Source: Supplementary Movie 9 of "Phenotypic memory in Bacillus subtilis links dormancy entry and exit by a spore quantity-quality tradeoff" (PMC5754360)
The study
The authors follow single bacteria on agarose pads through starvation and spore formation, then add nutrients and film the response of the same spores. They ask whether a spore's history affects its revival.

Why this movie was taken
It is a control for experiments with a strain whose sporulation kinase KinA, an activator of the signalling pathway for sporulation, is made when the inducer IPTG is present. Two panels: left, IPTG at t = 20 h; right, IPTG at t = 0 h. Red is probably bright-field and green a fluorescent reporter, as in the paper's other overlays; which reporter and the exact strain are not stated for this movie. Cells start in starvation medium; in the standard assay L-alanine is added after about 90 h and filming continues for 12 h. Usual frame interval 20 min; some frames may be repeats. The printed clock runs from 4 h to 104 h 20 min, probably counted from the start of starvation. Scale bar 5 µm.

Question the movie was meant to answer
How do cells given IPTG at the two times grow and form spores, and how do their spores respond to the nutrient?

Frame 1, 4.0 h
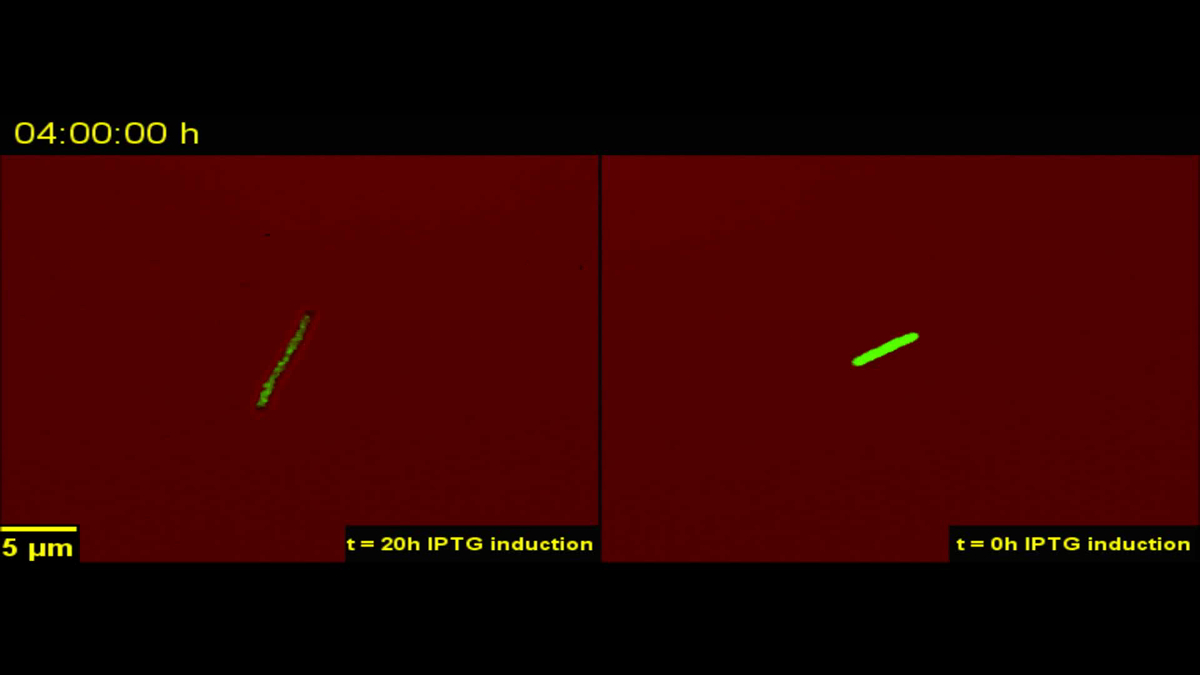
Each panel follows one Bacillus subtilis rod that must decide whether to keep growing or become a dormant spore. In starving cells, KinA feeds phosphate through the relay proteins Spo0F and Spo0B to Spo0A, and enough Spo0A~P commits the cell to an asymmetric division. The larger mother cell then engulfs the forespore, helps build its cortex and coat, and lyses to free it. L-alanine can later wake spores through the GerA receptor, triggering release of calcium-dipicolinate, cortex breakdown, rehydration and outgrowth. Here IPTG sets when KinA is made, so the experiment can test whether the timing of sporulation affects revival. In other work, raising KinA with IPTG sped up sporulation, lowered spore number and improved outgrowth in L-alanine (PMC7784978).

At 4 h both cells are still vegetative-looking rods, with no refractile forespore and no resolvable polar septum. The cell awaiting IPTG is about 9 µm long, probably sisters not yet separated, and its reporter is weak and patchy. The cell given IPTG at the start is about 5 µm long and its reporter fills the whole cytoplasm. With one cell per condition, an unnamed reporter and a different halo around the weak cell, this contrast may be only focus, so I would not link it to IPTG. The saturated signal could also hide an early septum.

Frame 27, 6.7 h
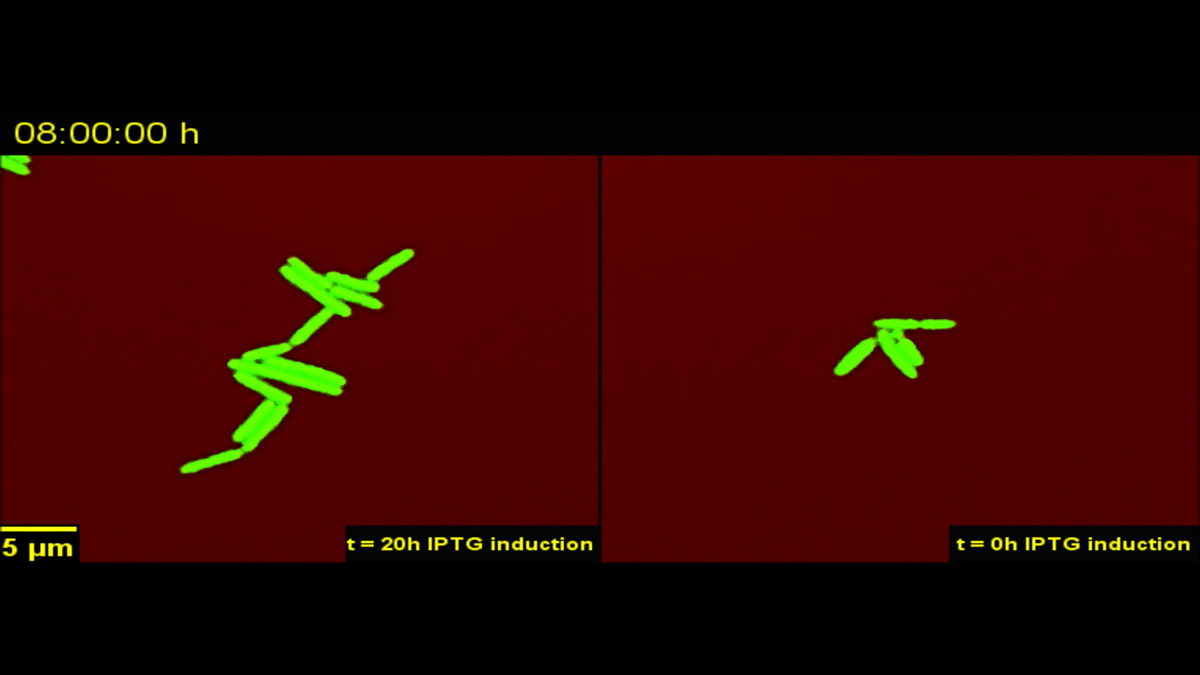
Both lineages are still growing and dividing, so neither has yet committed visibly to sporulation. Between 4:20 and 8:00 on the printed clock, the lineage awaiting IPTG increases its cell area about nine-fold, from a chain about 9 µm long to a dozen or more rods. That is about three doublings, one every 70 min or so. The early-IPTG lineage manages about two, one every 115 min or so, reaching only five rods. Early KinA may be raising Spo0A~P and restraining growth, though with single founders chance differences remain possible.

Daughters stay attached at their poles after septation. As the chain lengthens against agarose, it kinks at these joints and folds sisters side by side, probably because wall hydrolases have not fully cut the septa.

The uninduced cell's reporter is uniformly bright by 4:20, so its expression does not need IPTG. No forespore is visible in the reporter or in bright field.

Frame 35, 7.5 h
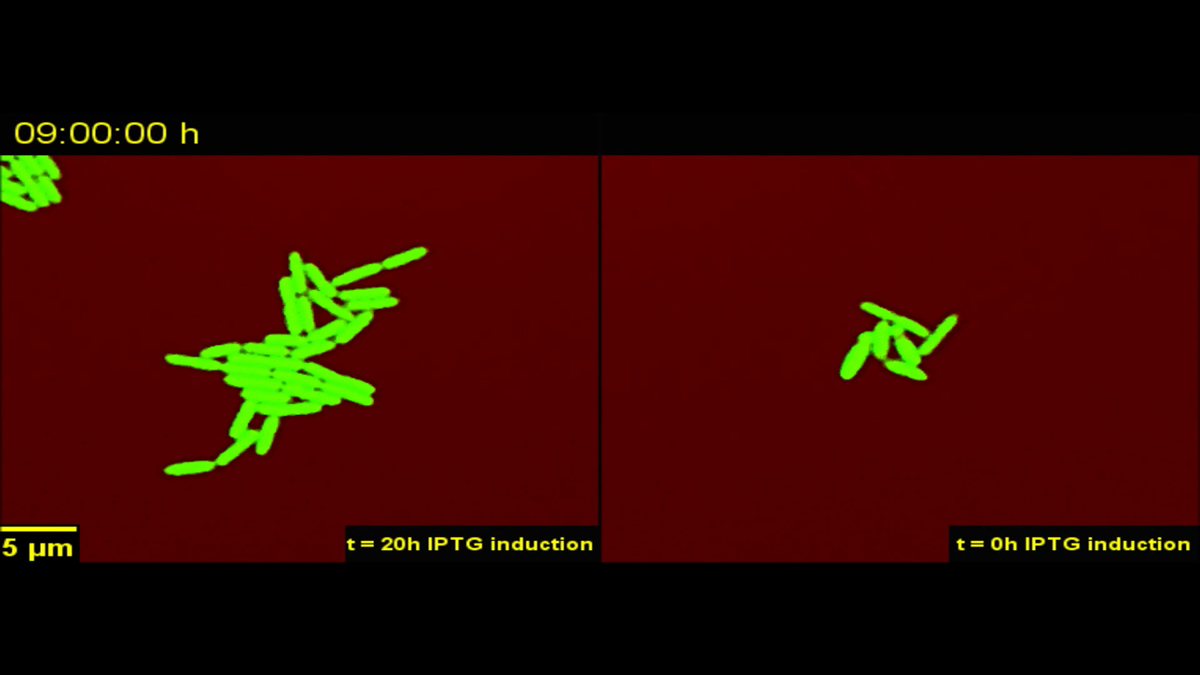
The lineage still awaiting IPTG remains in vegetative growth, with most of its rods dividing within the hour. Its two end cells show how: each elongates, pinches at mid-cell and becomes two similar daughters, one by 08:40 and the other by 09:00. That is medial FtsZ-type division, not the polar septation that starts a spore. Cell area rises by more than four-fifths and the count roughly doubles to about 30 shorter rods, presumably fed by leftover nutrients. Elongating rods buckle the chain at its joints and slide into side-by-side bundles, turning it into a packed microcolony.

The early-IPTG lineage also grows, but by only about two-fifths in the same hour, to about seven rods. Several still lengthen or pinch, while the stoutest barely elongates. Its cells may be leaving the growth cycle at different times, as high Spo0A~P would predict. A neighbouring late-IPTG group also expands, making founder chance somewhat less likely, though it partly lies outside the field. No forespore is visible in bright field in either lineage.

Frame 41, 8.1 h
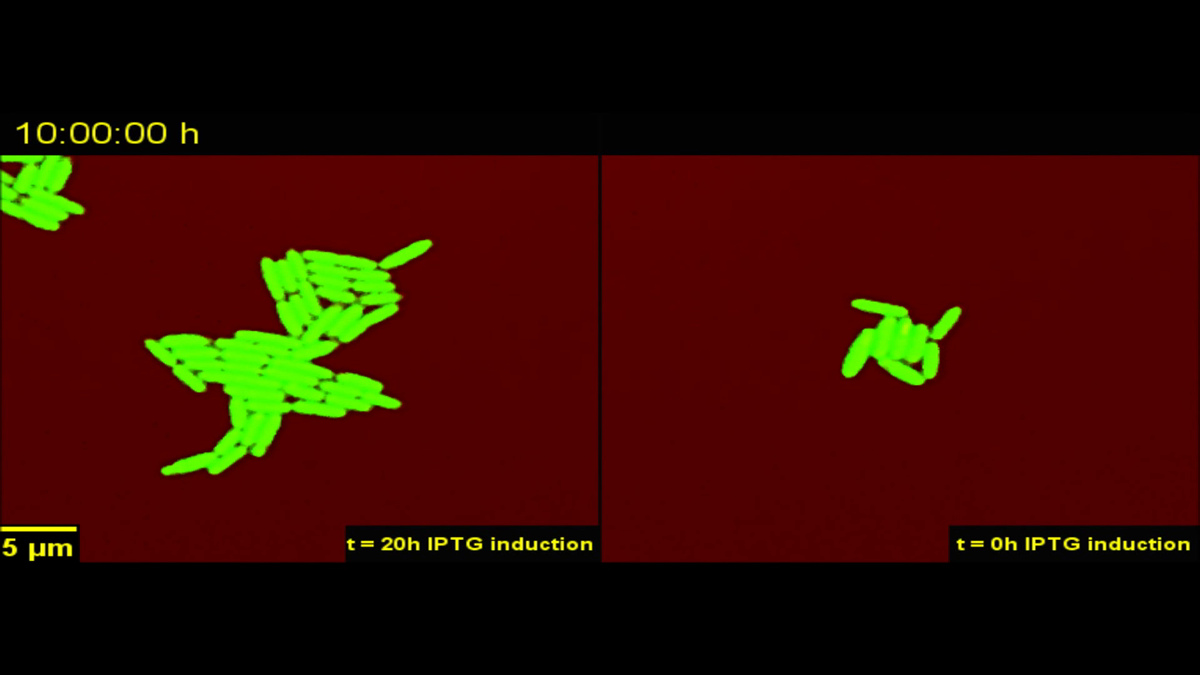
The early-IPTG lineage starts to show forespores: at 09:40 one of its inner rods holds a compact bright body in bright field, sharper by 10:00, which is probably a core beginning to lose water. Septation and engulfment must have come earlier, unresolved. The group has not stopped growing. Its cell area rises by nearly two-fifths in the hour; one outer rod lengthens until 09:20 and is two daughters by 09:40, while inner rods swing into a parallel bundle, making about eight or nine cells. Sporulating and dividing sisters therefore coexist, so early IPTG does not commit them all at once.

The late-IPTG lineage is still vegetative, with no bright body. Its area grows by about half, a doubling time near 100 min against about 70 min earlier, so nutrient is probably starting to limit it. Its two end cells lengthen less than that and do not represent the group. Between 09:00 and 09:20, an open loop of chained rods snaps into a row of four lying side by side. Elongation probably buckled the chain, with attraction between neighbouring cells or the thin liquid film closing the gap.

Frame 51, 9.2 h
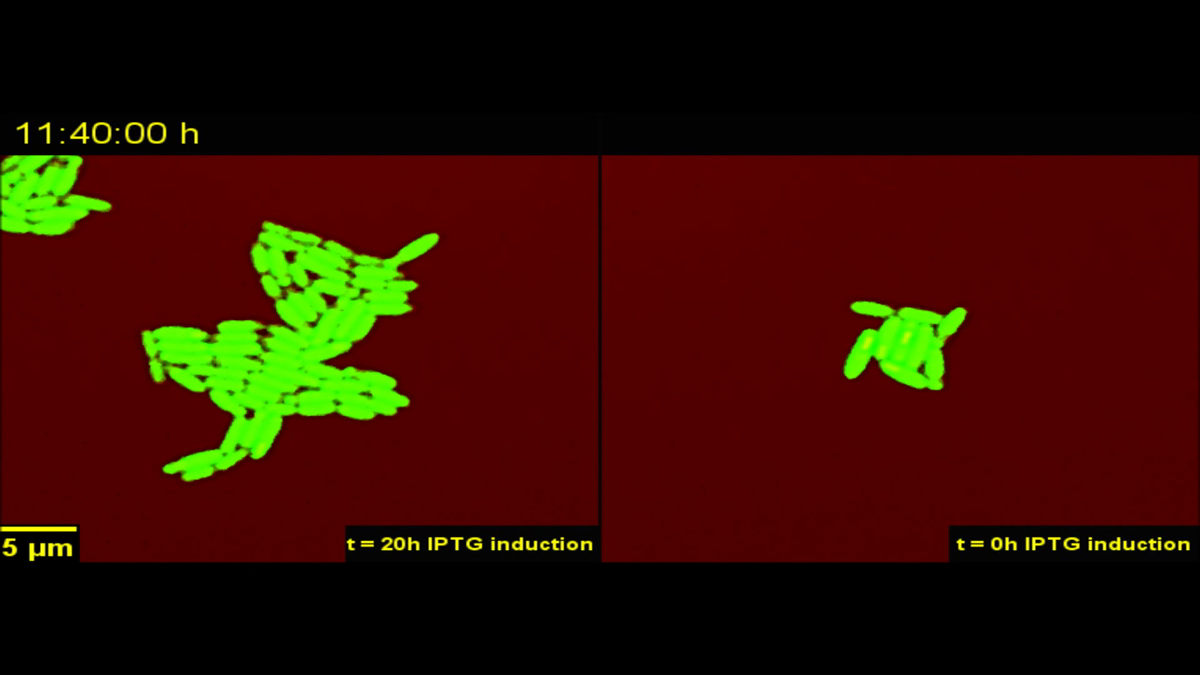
The early-IPTG lineage is sporulating while the late one has barely begun. In the early group the first inner forespore stays refractile, the stoutest rod gains one by 10:20, and four cells hold compact bright bodies about 1 µm long by 11:20-11:40. They dim together briefly at 10:40, which is focus, but none is lost. Growth here is ending: an outer rod lengthens until 10:40 and is two cells by 11:00, making nine, and cell area then levels off. The stoutest rod's lack of elongation now makes sense as early commitment.

The late-IPTG lineage is running down but still divides. In its upper wedge, an edge rod about 3 µm long is whole at 10:40 and by 11:20 is two similar daughters of roughly 1.6 µm, so this is medial division. The lineage's area rises by only about a quarter in 100 min and its cells get shorter, as in other B. subtilis cultures when nutrients dwindle. Gaps between the short cells suggest looser packing. Only at 11:40 do two or three of its rods show faint bright bodies, about two hours after the early group's first.

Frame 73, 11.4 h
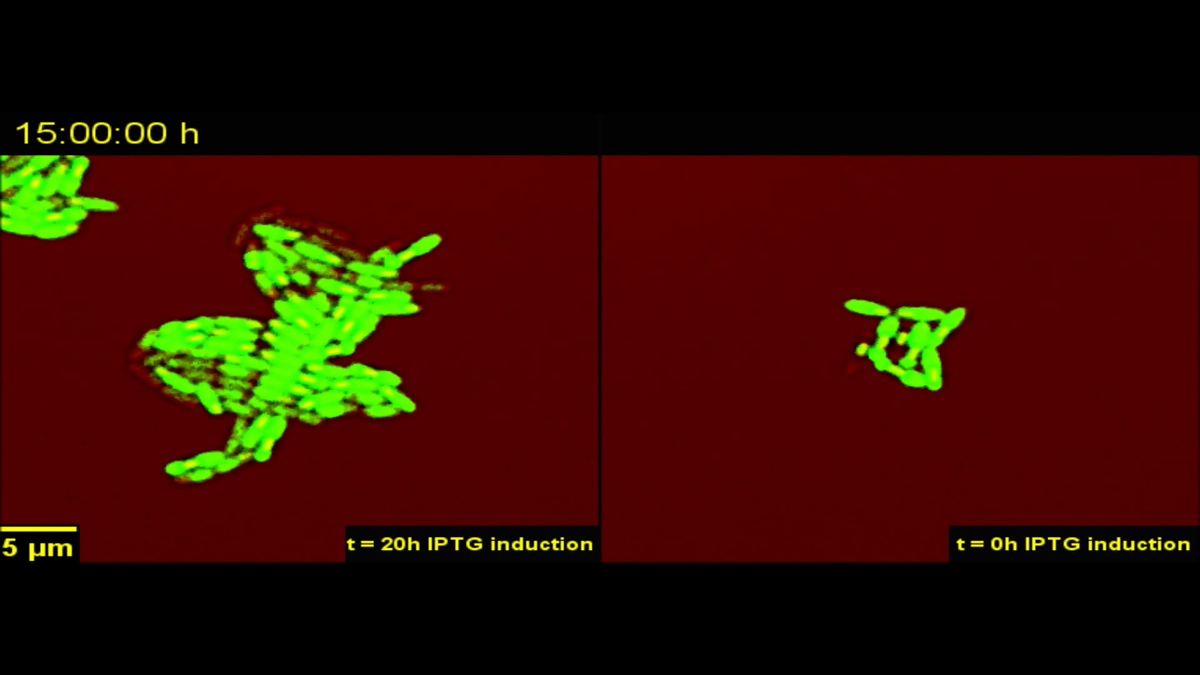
Both lineages are now sporulating, the early one ahead. In the late-IPTG lineage, compact bright forespores near one pole rise from about three at 11:40 to about ten at 12:40 and forty at 15:00, as their cores lose water and the cortex forms. If the clock starts with starvation, these cells commit before their 20 h IPTG, perhaps through leaky or native KinA or other kinases such as KinB.

Not every late-group sister follows. From about 13:20 some edge rods without bright bodies lose reporter, yet their bright-field outlines stay intact and they lengthen and push outward. They are probably living cells that stopped making the reporter and now dilute it by growth, rather than lysing cells.

In the early-IPTG group, five of nine cells hold bright bodies by 12:20, when the stoutest is already beaded, and all nine by 14:40. Between 14:20 and 14:40 the stoutest cell and an inner neighbour abruptly lose the reporter-filled lobes around their bodies, leaving two compact bodies and a faint remnant. That is probably mother-cell lysis freeing the first spores.

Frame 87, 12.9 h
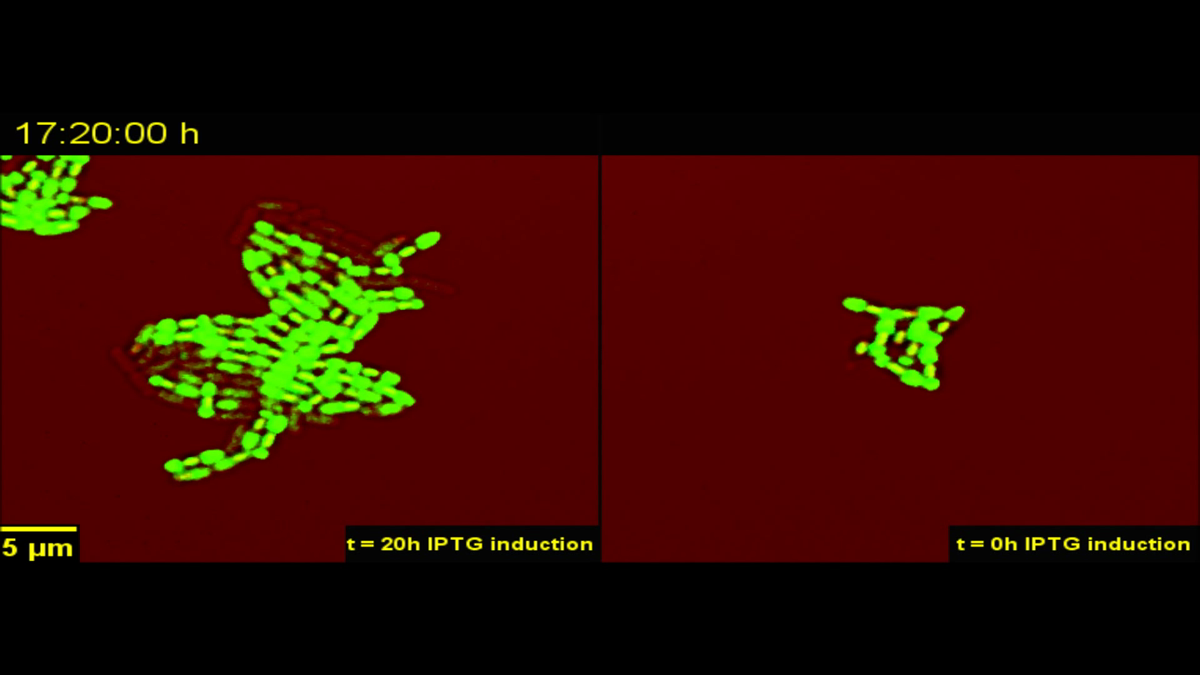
First-wave forespores are maturing in both lineages. In the late-IPTG lineage many smooth rods become beaded between 15:40 and 17:00: a narrow segment holds a bright body about 1 µm long, beside a rounder lobe still full of reporter. The bright segment is probably the forespore drying and taking up calcium-dipicolinate, and the lobe the surviving mother-cell cytoplasm. The number of bright bodies rises only from about 40 to 46, so new forespores are becoming rarer. Two forespores near the upper wedge gain sharp bright cores with dark borders by 16:20, and keep them, as refractile spores do.

Gaps open among the sporulating cells as they narrow. Rods without bright bodies keep fading in reporter but remain whole, and those at the edge of the upper wedge still lengthen. Sisters have split between sporulating now and continuing slowly as cells.

In the early-IPTG lineage all nine cells hold bright bodies throughout. The long outer rod's became refractile only around 14:00-14:20, more than four hours after the group's first, and its lobe shows clearly by 17:00. Early IPTG has hastened sporulation here, perhaps, but not synchronized it.

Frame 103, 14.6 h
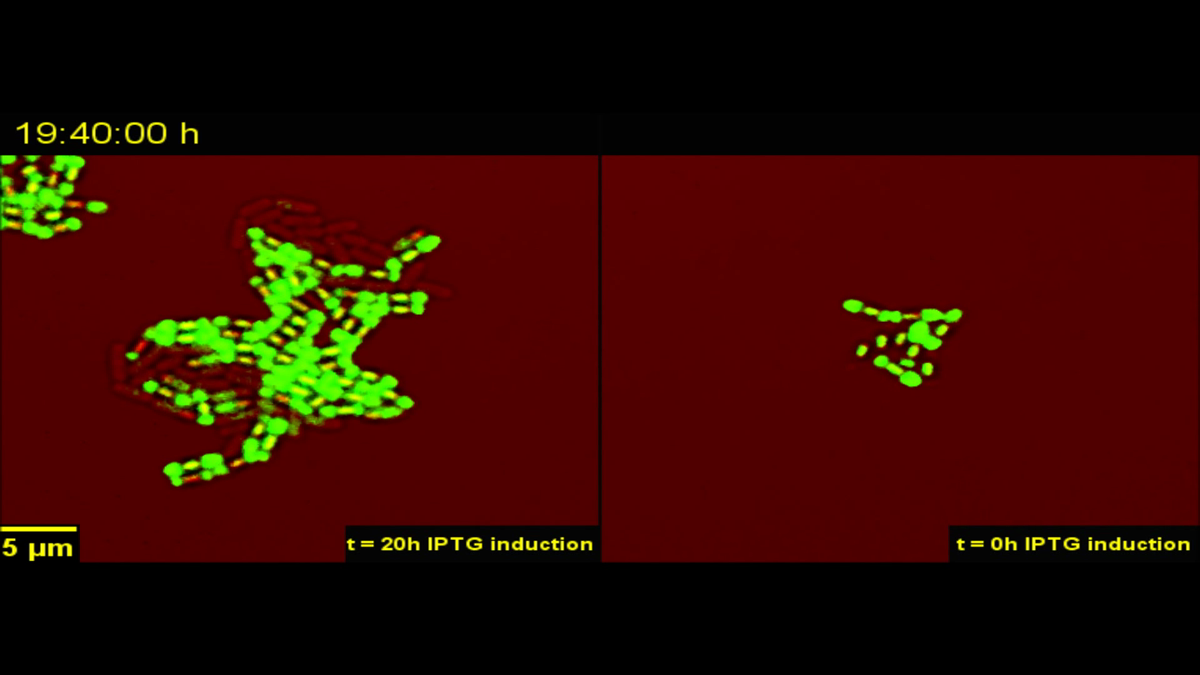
Both lineages are moving from forespore maturation toward mother-cell loss, at different times in different cells. In the early-IPTG group, another inner cell loses its lobes by 17:40, and the lower outer cell is cut down to a compact body about 1 µm long between 19:00 and 19:20. These are probably spores freed as mother cells lyse, although faint envelopes could remain. The long outer rod still keeps its lobe beside a bright body, so release is not synchronized.

In the late-IPTG lineage more forespores become bright, dark-bordered segments, but most still abut reporter-filled lobes, probably living mother-cell cytoplasm. The number of bright bodies creeps only from about 46 to 50, so the first wave of sporulation is nearly over. A few forespores, including one in the lower chain, lose reporter relative to the bright-field signal, consistent with increasing refractility.

Rods without bright bodies are now almost without reporter, but in bright field they remain smooth and unbroken, and in the upper wedge and left shoulder they have become more numerous. They are probably slow-growing survivors still undecided. All this precedes the 20 h IPTG.

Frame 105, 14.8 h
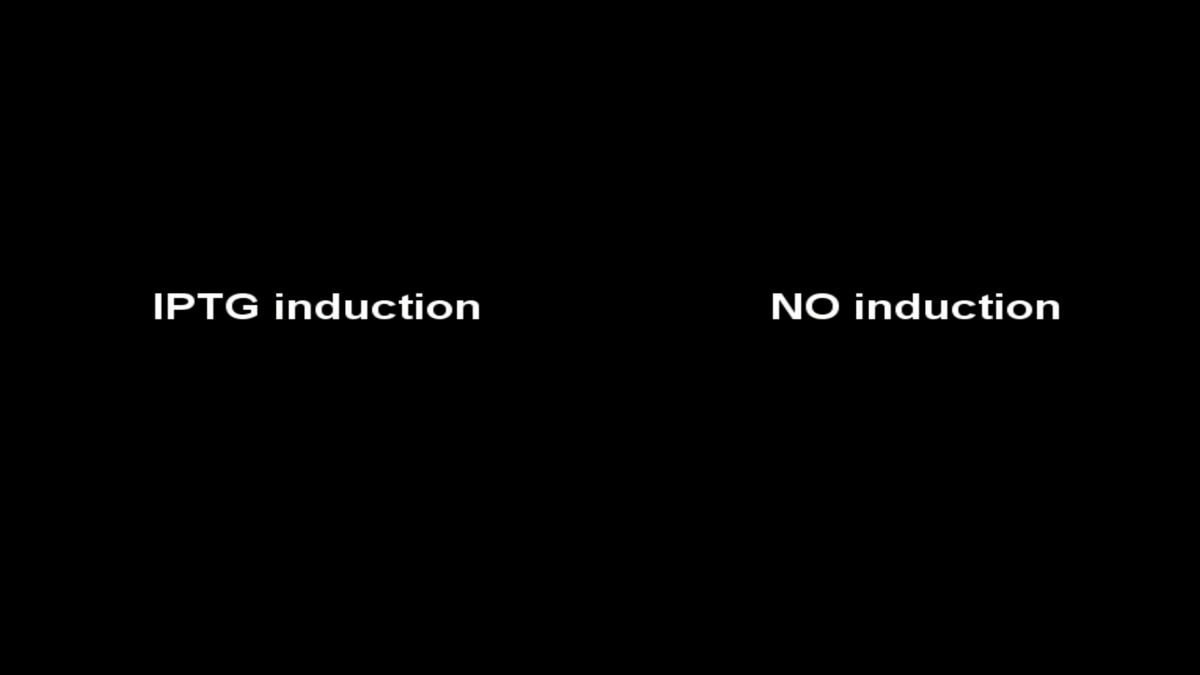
This card shows no cells, so it adds no observation of growth or spore formation. It marks the treatment: the late lineage now receives IPTG, presumably at the labelled 20 h. "NO induction" probably means only that the early lineage, induced at the start, gets no new dose.

The last view, at 19:40, suggests who can still respond. IPTG probably frees the *kinA* promoter from LacI, but making KinA needs a cell that can still transcribe and translate. Dehydrating forespores probably can do little. The reporter-filled lobes may still be able to, but those paired with forespores have already committed, so extra Spo0A~P should not change that decision. The cells most open to it are the few dozen pale, intact rods without forespores, which have gone on growing while their reporter faded.

New forespores in these rods, well behind their sisters, would be expected if IPTG acts. Those appearing very soon must have begun before it, since spore formation takes about 6 to 8 h (PMC4213463). Without a matched uninduced group, late spontaneous sporulation would remain possible.

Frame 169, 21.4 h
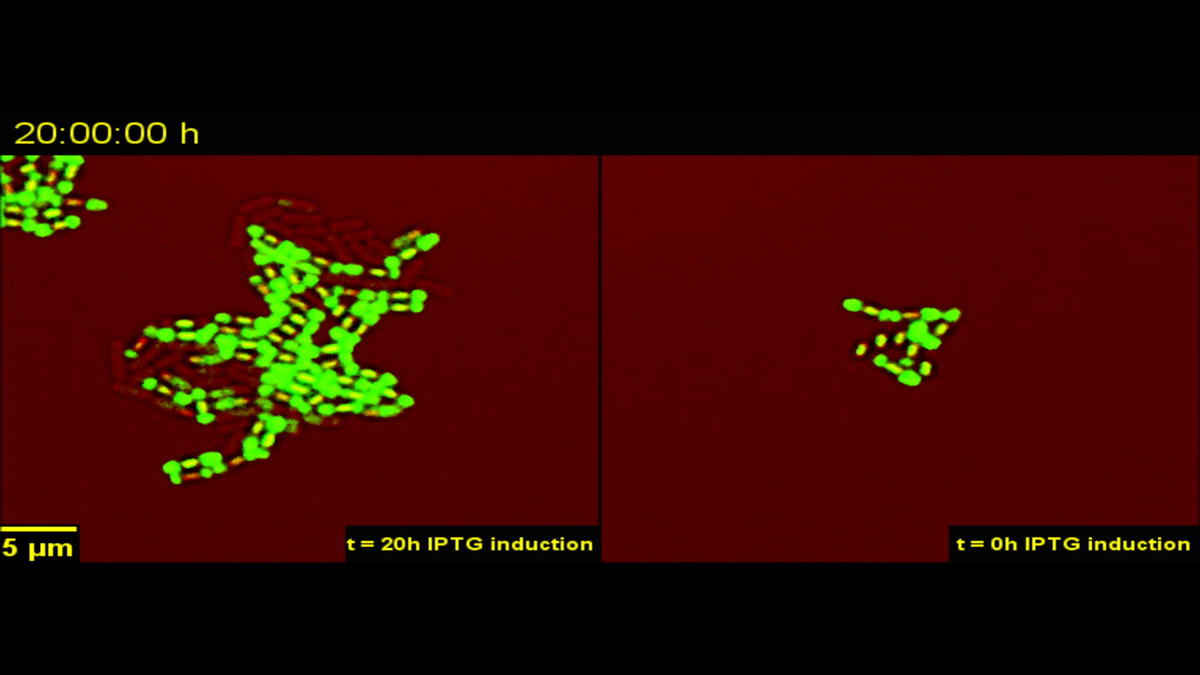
At 20:00 the late-IPTG lineage is a mixed population, and this is the baseline at IPTG addition, too early to show a response. About fifty cells pair a dark-bordered forespore about 1 µm long with a rounded, reporter-filled lobe, probably the mother cell's remaining cytoplasm. Forespores differ in how much reporter they show relative to the bright-field signal, suggesting unequal maturation, although focus and reporter carry-over could contribute.

Around them, mainly in the upper wedge, left shoulder and beside the lower chain, lie a few dozen pale rods with little reporter and no forespore. Their outlines are smooth and unbroken, so they are probably living cells rather than empty walls. The pool that IPTG could newly commit is therefore substantial. A few lower cells hold only dim, grainy reporter and may be mother cells losing their contents.

The early-IPTG group mixes compact, probably freed spores with forespores still beside lobes. Even with IPTG from the start, release is incomplete.

